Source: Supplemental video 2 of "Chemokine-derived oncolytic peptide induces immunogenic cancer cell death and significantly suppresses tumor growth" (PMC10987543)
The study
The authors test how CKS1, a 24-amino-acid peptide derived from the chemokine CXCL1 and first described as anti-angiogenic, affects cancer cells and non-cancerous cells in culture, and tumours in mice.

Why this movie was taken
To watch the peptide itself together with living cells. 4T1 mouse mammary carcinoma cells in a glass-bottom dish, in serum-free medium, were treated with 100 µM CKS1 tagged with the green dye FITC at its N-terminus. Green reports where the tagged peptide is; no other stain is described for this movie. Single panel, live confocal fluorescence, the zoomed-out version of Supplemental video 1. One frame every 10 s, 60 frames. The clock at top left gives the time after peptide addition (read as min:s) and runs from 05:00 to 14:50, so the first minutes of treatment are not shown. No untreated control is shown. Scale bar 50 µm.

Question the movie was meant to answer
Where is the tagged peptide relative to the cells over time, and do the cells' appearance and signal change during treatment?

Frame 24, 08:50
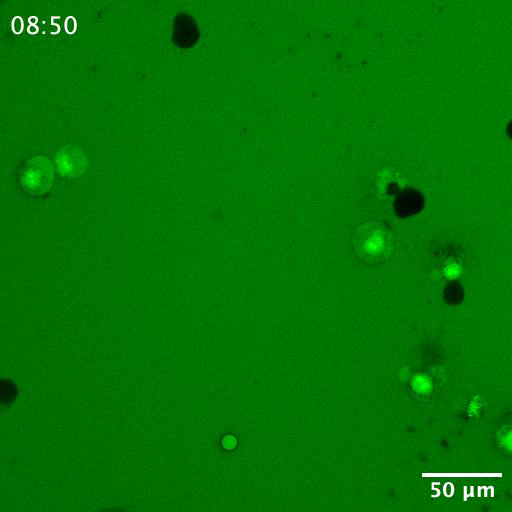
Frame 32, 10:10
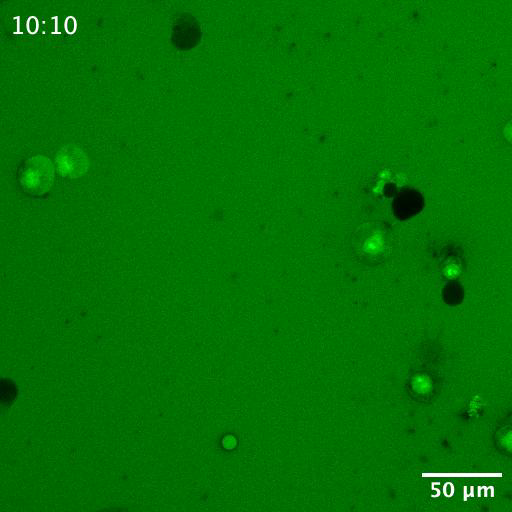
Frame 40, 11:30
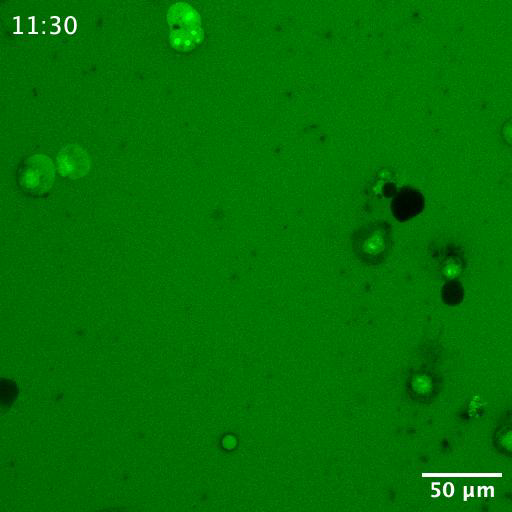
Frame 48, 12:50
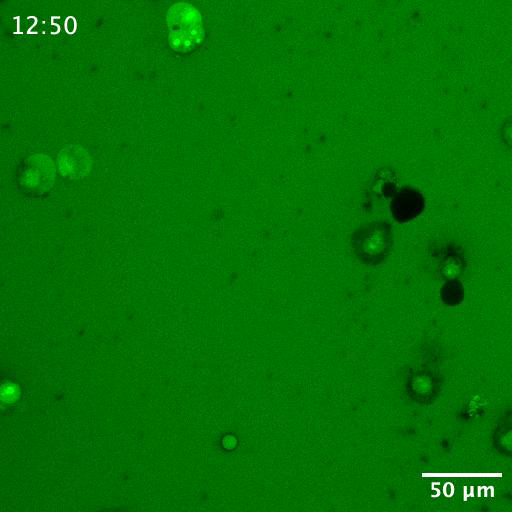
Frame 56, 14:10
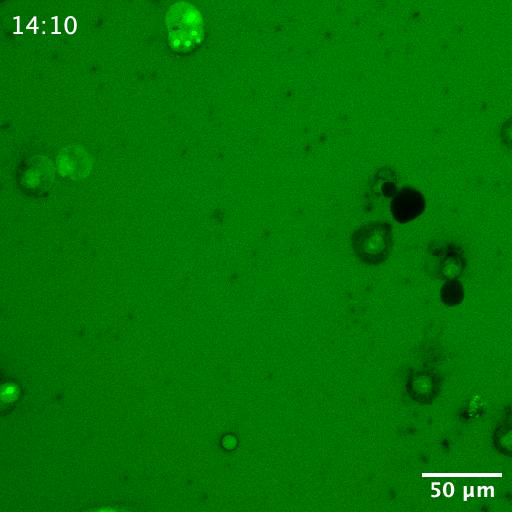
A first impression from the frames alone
Opened cells reverse contrast: peptide rises above bath level, then the rim falls below it and stays low. Seen: several cells first fill above the bath. Minutes later their periphery becomes darker than the bath while a core stays brighter. The large cell's rim is near bath level at 10:10, below it by 10:50-11:10, and darker still at 14:50, with a smooth outer edge and no shrinkage. Established: loss of bound peptide from an open cell should stop at bath level. Inference: the peripheral cytoplasm later excludes or extinguishes the peptide signal. It may set into a dense gel or coagulate, perhaps driven by the peptide itself. Alternatively, the membrane reseals and trapped FITC bleaches without being replaced. The detached blebs fade only to bath level and never turn dark, so the reversal seems tied to the structured cell body. The background does not explain this.

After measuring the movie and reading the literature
Opened cancer cells turn darker than the bath
In 6 of 10 cancer cells opened by a green-tagged peptide, the outer part first glowed brighter than the surrounding fluid and minutes later was darker than it, suddenly in two cells and gradually in four, most likely because bound peptide is lost and solid cell remains take up space.

No test here can settle the cause: there is no bleaching-recovery experiment, inert second dye, z-stack, membrane marker or change of laser dose. What can be counted is the pattern.

Cells opened by the peptide fill with green, often above the surrounding fluid. Of 10 opened cells measured, the outer part of 6 later fell from above 1.05 to below 0.95 of bath. One low-edge rim was never above bath, and three cells were still bright at the end. The bath control varies by 0.004 and an intact neighbour stays near 0.1, so the reversal is not noise. The reader's list needs correction: material above the small pair was spilled and never bright, the upper-left lobe and upper-pair cell should be added, and one bleb position does end below bath.

The shape differs between cells. Two of the six hold a plateau and then fall fast: the large cell from frame 30 and the upper-left lobe from frame 54. The other four decline gradually, one of them fitted as well by a simple decay. Rim and core begin together in one of five.

For the two sudden cases, bursting is the natural reading. The source reports swelling, blebs and burst, and in video 4 one calcein-filled lobe empties in about 60 s while its neighbour declines slowly. Material that spills from a cell is dark at once, so cell remains can exclude peptide without a slow change of state. My overall reading is that bound peptide is lost and remains that take up space are left behind (about 60%). That bursting explains all six is less likely (about 35%), and rupture itself was not seen with a membrane marker.

Bleaching remains a real rival (20%). Against it as sole cause, the large rim changed by -0.02 while the lower rim changed by -0.26 in the same frames. For it, most falls are gradual, and core fading bends near frame 30 in three cells, including one that keeps its lobe, which also leaves room for a shared imaging change. Sealing plus bleaching fits poorly with the sudden cells. Gelling is possible but unmeasured.

In CT26 cells the same rule is met by 2 of 7, three more drift from near bath to below it, and two do not reverse. Video 1 is the same cell as here.

Fig. 3B of the source pictures the dark ring at 14:00, but the text read does not discuss it. Rigidification in bacteria and coagulation in necrotic cells are known relatives; neither is tested. What is new is modest: a count and timing for a feature the authors already show.

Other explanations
(a) Photobleaching of bound peptide as the main cause, 20%. For: 4 of 6 falls are gradual; cores and debris fade; core bends cluster in time. Against: large rim changes -0.02 while lower rim changes -0.26 over the same f17-f31; unburst lobe rises to 1.27 first. No laser-dose test.
(b) Peptide-driven gelling or coagulation that newly excludes peptide, 10%. For: slow deepening. Against: spilled material dark at once; no mobility or density measurement.
(c) Out-of-focus or lens shading, or a focus shift, as the main cause, 7%. For: static sphere halo; clustered bends. Against: the bath stays flat, the large cell's dark annulus fills the former body with an unmoved edge, and it repeats in flat CT26 cells. No z-stack.
(d) Resealing plus bleaching, 3%. Against: sudden fall and lobe loss in 2 cells; not directly tested in the other 4.
(e) FITC quenching: untestable here.

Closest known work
Nearest: PMC10987543, the source (opened): swelling, burst and cytosol release reported and the dark ring pictured. Left as new: the counted, timed fall below bath (6 of 10) and its two shapes.
PMC4104761 Cypep-1 (opened, passages): lytic peptide on the same 4T1 cells, time-lapse content loss; no labelled peptide bath in passages read.
PMC11292251 Rh-R9 in E. coli (opened, passages): labelled peptide enters after calcein leakage; no later fall below bath found.
PMC6338858 LL-37 in E. coli (opened, passages): peptide rigidifies cytoplasm, but stays bound.
PMC5133435 (opened, passages): nucleocytoplasmic coagulation keeps insoluble protein in necrotic cells; no bath dye.
PMC8720079 (opened, passages): dextran influx and efflux in secondary necrosis; no reversal found.
PMC5333355 (opened, passages): FITC-PuroA entry in Candida; no reversal found.
PMC10657445, PMC10987646 NINJ1 (abstracts only).

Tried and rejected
Bath drift 134 to 113 grey levels with a jump near frame 3: removed by normalisation, control flat. Duplicate frames: none. Saturation: cores only. A common decay clock: several exponential fits gave unphysical asymptotes. 'Every reversal is an abrupt burst' and 'rim and core start together', both in my first draft: rejected, 2 of 6 and 1 of 5. Large cell shrinking: edge unmoved. Ten literature searches found no report of below-bath reversal; they cover titles and abstracts only.

